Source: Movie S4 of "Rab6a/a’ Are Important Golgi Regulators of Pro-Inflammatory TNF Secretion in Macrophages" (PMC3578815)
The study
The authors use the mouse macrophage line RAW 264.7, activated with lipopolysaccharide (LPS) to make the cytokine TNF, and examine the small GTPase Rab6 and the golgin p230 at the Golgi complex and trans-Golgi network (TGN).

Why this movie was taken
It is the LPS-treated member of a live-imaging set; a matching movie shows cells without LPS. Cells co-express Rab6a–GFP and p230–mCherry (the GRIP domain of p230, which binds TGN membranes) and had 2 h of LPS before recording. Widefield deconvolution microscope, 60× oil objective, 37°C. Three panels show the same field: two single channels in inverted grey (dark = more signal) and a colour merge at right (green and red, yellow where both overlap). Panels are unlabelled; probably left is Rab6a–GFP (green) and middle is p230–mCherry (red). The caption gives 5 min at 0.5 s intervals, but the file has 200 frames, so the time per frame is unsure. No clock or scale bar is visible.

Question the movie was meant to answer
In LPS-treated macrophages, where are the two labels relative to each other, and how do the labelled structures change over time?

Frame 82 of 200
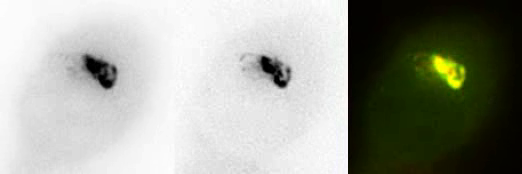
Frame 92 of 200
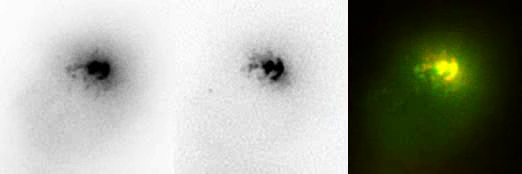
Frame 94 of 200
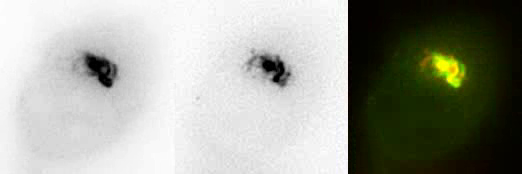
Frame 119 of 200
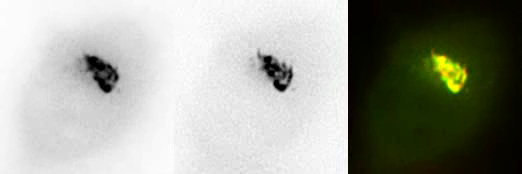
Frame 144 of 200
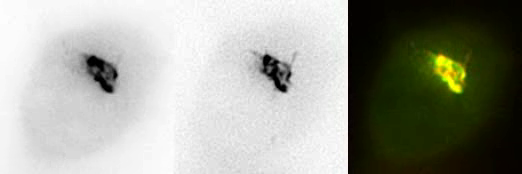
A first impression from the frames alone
P230 fades before Rab6a where specks stop at the cell margin. Seen twice: a moving p230 speck stops near the margin, its p230 signal goes, and a faint Rab6a patch stays (p230 gone by frame 96; later p230 fades while Rab6a lingers to about frame 151). Known: in other cells Rab6 can remain on secretory vesicles until they reach the plasma membrane, while GRIP domains need Arl1. Inference: carriers may lose the Arl1/GRIP domain first and keep Rab6 while docked. In the first case the Rab6a patch may have been there already, and mCherry noise could hide weak p230.

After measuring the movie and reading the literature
One carrier loses p230 first; another does not
In one living macrophage, one transport carrier lost its p230 label within a frame of stopping near the cell edge while some Rab6a stayed a few frames longer, but the second reported carrier kept both labels and lost them together, so no rule on the order of loss can be drawn.

The order fits 1 of the 2 reported events, and 1 of 4 hand-checked final losses in two cells. Nothing here tests why: the movie has no reporter for docking, fusion, cargo or Arl1, and my attempt at an automated census failed because tracks break up.

Carriers leaving the Golgi can carry p230 (through its Arl1-binding GRIP domain), Rab6a, or both. The first reader proposed that those stopping at the cell margin lose p230 first.

The first event is real. A p230 speck runs to the left margin and is bright in both channels at frames 94-95. At frame 96 p230 drops from z 12.7 to 3.0, while Rab6a slips from 7.6 to 6.7 and fades to its earlier level by about frame 100-103. The lingering Rab6a is local: ten other rim positions show at most 1.0 grey level over frames 96-99, against 5.1 at the site. A Rab6a speck beside the site later clears in one frame, which argues against compression ghosting.

Four measurements weaken it. Merge green loses about two thirds of its excess at frame 96, although Rab6a-mostly specks also look weak there. Focus was unstable until frame 94. A weak p230 residual remains. A fainter rim shoulder was already present.

The second event refutes the claimed order. p230 stays on the Rab6a spot through frame 157, six frames past its supposed loss, and both reach chance together around frames 158-160. The carrier glides along the margin rather than docking. Earlier, in frames 141-143, Rab6a drops from 9.9 to about 3 and then returns while p230 stays at 11-16. One label can thus vanish and come back, so a single dropout cannot be read as release.

In the unstimulated movie I found no clear repeat. Two dual carriers lose both labels at nearly the same time. A third, Rab6a-strong, stops and fades over about 20 frames but had almost no p230 to lose.

The paper reports mixed carriers with Rab6 often more distal and p230 leaving before Rab6 under brefeldin A. Figures 5, 6, 7 and 9 do not show loss on carriers at the margin. That Rab6 stays on carriers until the plasma membrane is known in HeLa. What is left as new is one untreated carrier with this order, contradicted by its neighbour. Two-colour TIRF over many carriers, with a fusion reporter, would be needed.

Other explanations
As the cause of event 1:
1. Two objects, or p230 leaving the focal plane or moving off while a Rab6a structure stays: about 45%. For: widefield, focus unstable in f88-94; the f141-143 dropout shows one label vanishing and returning. Against: no p230 speck nearby after f95; Rab6a rises on arrival.
2. True sequential release (GRIP domain off first): about 20%. For: sharp p230 loss; BFA strips p230 before Rab6 in these cells; RAB6 stays on carriers to the plasma membrane in HeLa. Against: event 2, S3; no Arl1 or fusion readout.
3. Fusion with Rab6a spreading in the membrane: about 15%. For: elongation along the rim in f97-99. Against: the rim has that shape; no reporter.
4. Rim-wide refocusing: about 5%. Against: 10 other rim positions do not linger.
5. Codec ghost: about 5-10%. For: merge green disagrees at f96-98. Against: a Rab6a speck beside the site clears in one frame (z 6.7 to 1.0).
Remainder undecided. For event 2, noise in p230 at f148-150 (z 4.2-5.3) explains the apparent early fading.

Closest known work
Nearest: PMC3578815 (source, opened): same cells and probes; p230 leaves membranes before Rab6 under BFA; mixed labels on tubules. Left as new: order of loss on one untreated carrier near the margin, n=1 and contradicted by event 2.
PMC6605799 (opened, passages): in HeLa, RAB6 stays on post-Golgi carriers, including those with TNF-alpha, until the plasma membrane. Differs: no golgin followed in the passages read.
PMC11406995 (opened, passages): states Rab6 stays on secretory vesicles until fusion and that Rabs then diffuse and detach; peripheral Rab6a clusters. Differs: Vero cells, virus cargo, no golgin in the passages read.
PMC7710357 and PMC5267433: search listings only, not opened.
No paper found ordering GRIP-golgin against Rab6 loss on single carriers (title and abstract search only).

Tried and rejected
Repeated frames: none by frame difference. Codec persistence: no obvious keyframe signature; control speck clears in one frame; merge green is still discordant at f96-98. Rim-wide focus change: 10 other rim positions do not linger. Pre-existing patch: a weak shoulder existed, but the spot rises on arrival. p230 moving on along the rim: no peak above noise nearby, though a weak residual averages z 1.36 at the site. Automated census of loss order: too noisy, and its printout in a check was cut short. p230 speck f69-82 near (35,87): marginal Rab6a (z about 4), not counted.

